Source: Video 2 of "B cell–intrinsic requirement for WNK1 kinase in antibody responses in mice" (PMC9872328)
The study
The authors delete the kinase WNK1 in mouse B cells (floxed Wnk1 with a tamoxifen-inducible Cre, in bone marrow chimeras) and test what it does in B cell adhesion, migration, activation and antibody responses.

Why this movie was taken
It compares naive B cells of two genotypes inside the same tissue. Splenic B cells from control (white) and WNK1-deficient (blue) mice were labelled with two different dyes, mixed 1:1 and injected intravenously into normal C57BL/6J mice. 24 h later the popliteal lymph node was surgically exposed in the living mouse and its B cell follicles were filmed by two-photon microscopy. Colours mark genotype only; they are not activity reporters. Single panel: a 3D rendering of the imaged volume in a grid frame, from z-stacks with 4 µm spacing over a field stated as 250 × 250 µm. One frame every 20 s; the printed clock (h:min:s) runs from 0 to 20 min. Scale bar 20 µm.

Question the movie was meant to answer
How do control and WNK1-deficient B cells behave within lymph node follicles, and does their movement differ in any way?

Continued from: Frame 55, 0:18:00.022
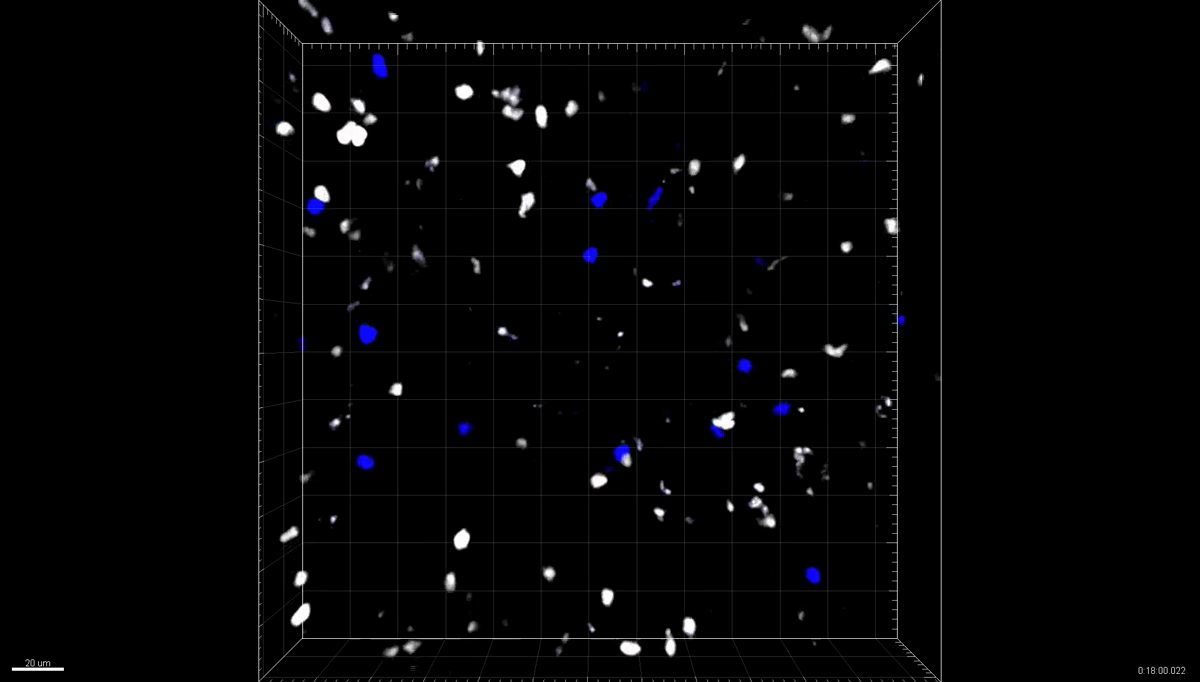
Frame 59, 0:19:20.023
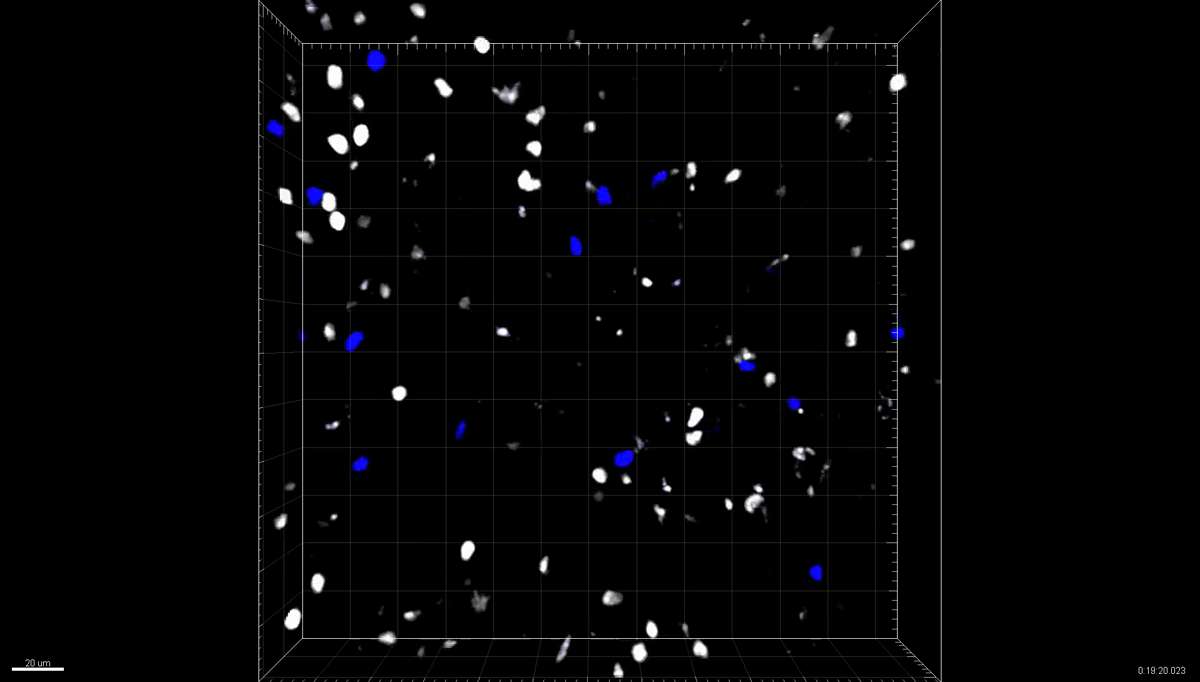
WNK1-deficient B cells still crawl in bouts, but control B cells cover more tissue over these 80 s. Five or so mutants move about 5–8 µm and most others 1–4 µm. Many controls travel 8–11 µm and one in the upper mid-follicle about 13 µm, although another stays within 2 µm. The parting mutants widen their gap from about 33 to 42 µm, one lengthening as it goes, while the upper mutant between them stalls again. Both genotypes pause and hold headings in the same tissue, so the defect looks like a lower crawling speed.

Controls keep changing neighbours. The two-lobed upper-side profile resolves into two cells, while two upper mid-follicle controls converge into one outline. The pair covering a lower mutant leaves by about 11 µm as two cells; that mutant nearly fades away, probably in depth. Near the side, a control shifts off a mutant it had masked. Two controls line up beside another slow mutant, though projection cannot prove contact.

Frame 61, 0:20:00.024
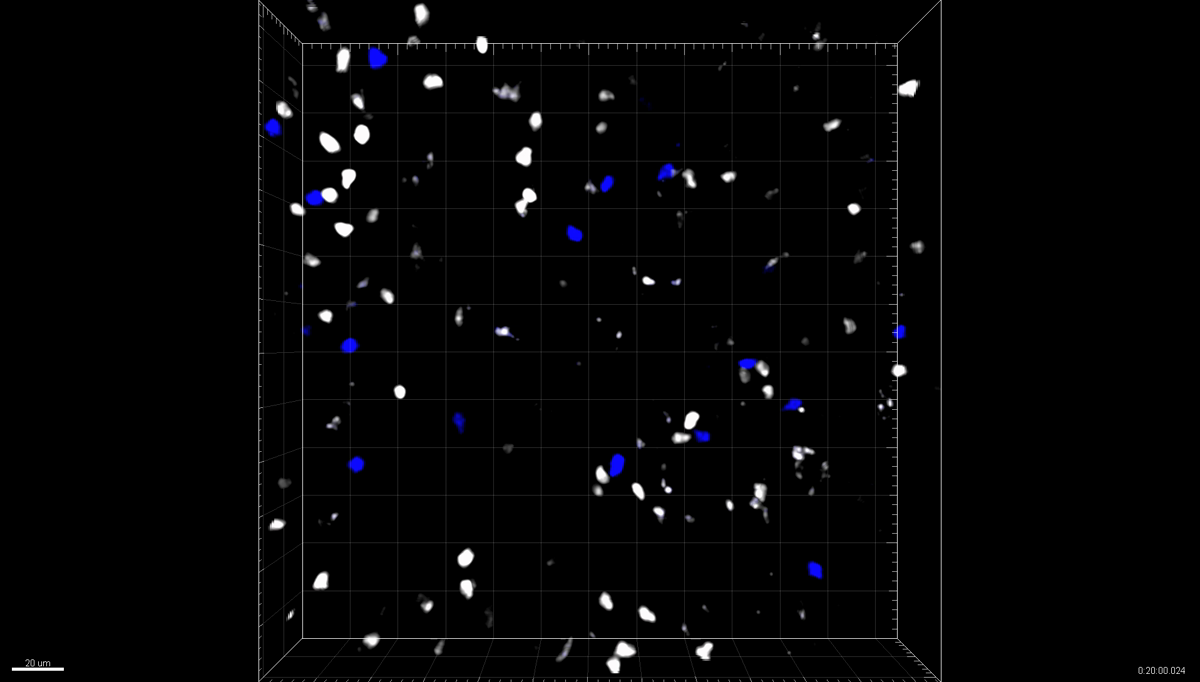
Control B cells finish as they began, crawling faster than most WNK1-deficient cells in the same tissue. In these 40 s many controls cover about 4–7 µm, although some stall. Most mutants shift 0–3 µm; about four reach 4–5 µm.

The upper mutant resumes crawling, and the two parting mutants beside it also move about 4–5 µm, but on similar headings, so their gap holds near 43 µm. A faint fragment beside them stays put, so all three are crawling. In mid-follicle, one or two controls probably cross a mutant's flank by about 8 µm while it hardly moves. The lower mutant that had faded probably returns beside its former control companions, fitting movement in depth.

Over 20 min, mutants crawl at about 4.2 µm/min in projection against about 6.0 for controls, yet they turn, hold a heading and pause much as controls do. WNK1 loss therefore appears to lower forward speed while sparing steering, traction and detachment. In T cells, blocking integrins did not restore the speed of WNK1-deficient cells, whereas WNK1-driven ion and water entry at the leading edge supports protrusion (PMC10700356). Weak CXCR5-driven protrusion is thus the likelier cause here too, but the movie cannot show it.

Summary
Naive B cells search a lymph node follicle by amoeboid crawling over the stromal network, normally guided by CXCL13 acting on CXCR5. Control and WNK1-deficient B cells shared one volume and crawled for all 20 min. The mutants were slower throughout: about 4.2 µm/min in projection against about 6.0 for controls, with nearly the same gap in the first, middle and last thirds. Over a minute the typical mutant shifted 3–4 µm and the typical control 4–5 µm; quick controls reached 8–12 µm and a few 13–15. Some mutants kept pace: one ran on a steady heading from about 7:40 to 9:40, another moved well from 10:40 to 15:00, and the upper mutant left its control companions from 14:00 to 17:00. The gap closed briefly at 13:00–15:00, mainly because controls slowed. Mutants turned, held headings and paused much as controls did. WNK1 loss therefore seems to lower crawling speed, leaving steering, traction and detachment workable.

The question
Control B cells roam the follicle faster than WNK1-deficient B cells, which are alive and motile but about 30% slower in projection, with overlapping ranges; their mean squared displacement over a minute is about half. The movie answers the question for this one volume. Good examples are 0:00–1:20, 5:00–5:40 and 10:40, where controls change neighbours while most mutants barely advance; 8:40–9:40 and 14:00–17:00 show exceptions. Stationary fragments and divergent paths rule out drift. Depth movement is missing, fast cells leave the volume sooner, and only about 25 mutant tracks were usable. The movie does not show whether chemokine response, protrusion or integrin release is at fault. In T cells lacking WNK1, blocking integrins did not restore speed (PMC10700356), which makes sticking the weaker candidate.

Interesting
1. Slower engine, same steering. Mutants lose speed, yet successive 20 s steps turn by about 26° in mutants and 27° in controls, and paths over 2 min are equally straight. This points to weak forward protrusion more than lost polarity; in T cells WNK1 drives ion and water entry at the leading edge. Fairly sure of the pattern, unsure of the cause; test with 3D tracks, F-actin reporters, hypotonic rescue and LFA-1 blockade.

2. Fast mutants. One mutant covered about 20 µm in two minutes, and neighbouring mutants parted by 42 µm. They may be the fast end of a slower range, keep residual WNK1, or follow favourable stroma. Sure of the runs, unsure of the cause; test with single-cell WNK1 measurement and labelled stroma.

3. Fewer mutants than controls, roughly one to three, despite 1:1 injection and steady for 20 min. WNK1 may support homing, follicle entry or survival; T cells without WNK1 home poorly to nodes (PMC10700356). Sure of the imbalance here, unsure of the cause because dye detection or sampling could contribute; test with dye swaps and flow-cytometry counts in blood, spleen and node at several times.

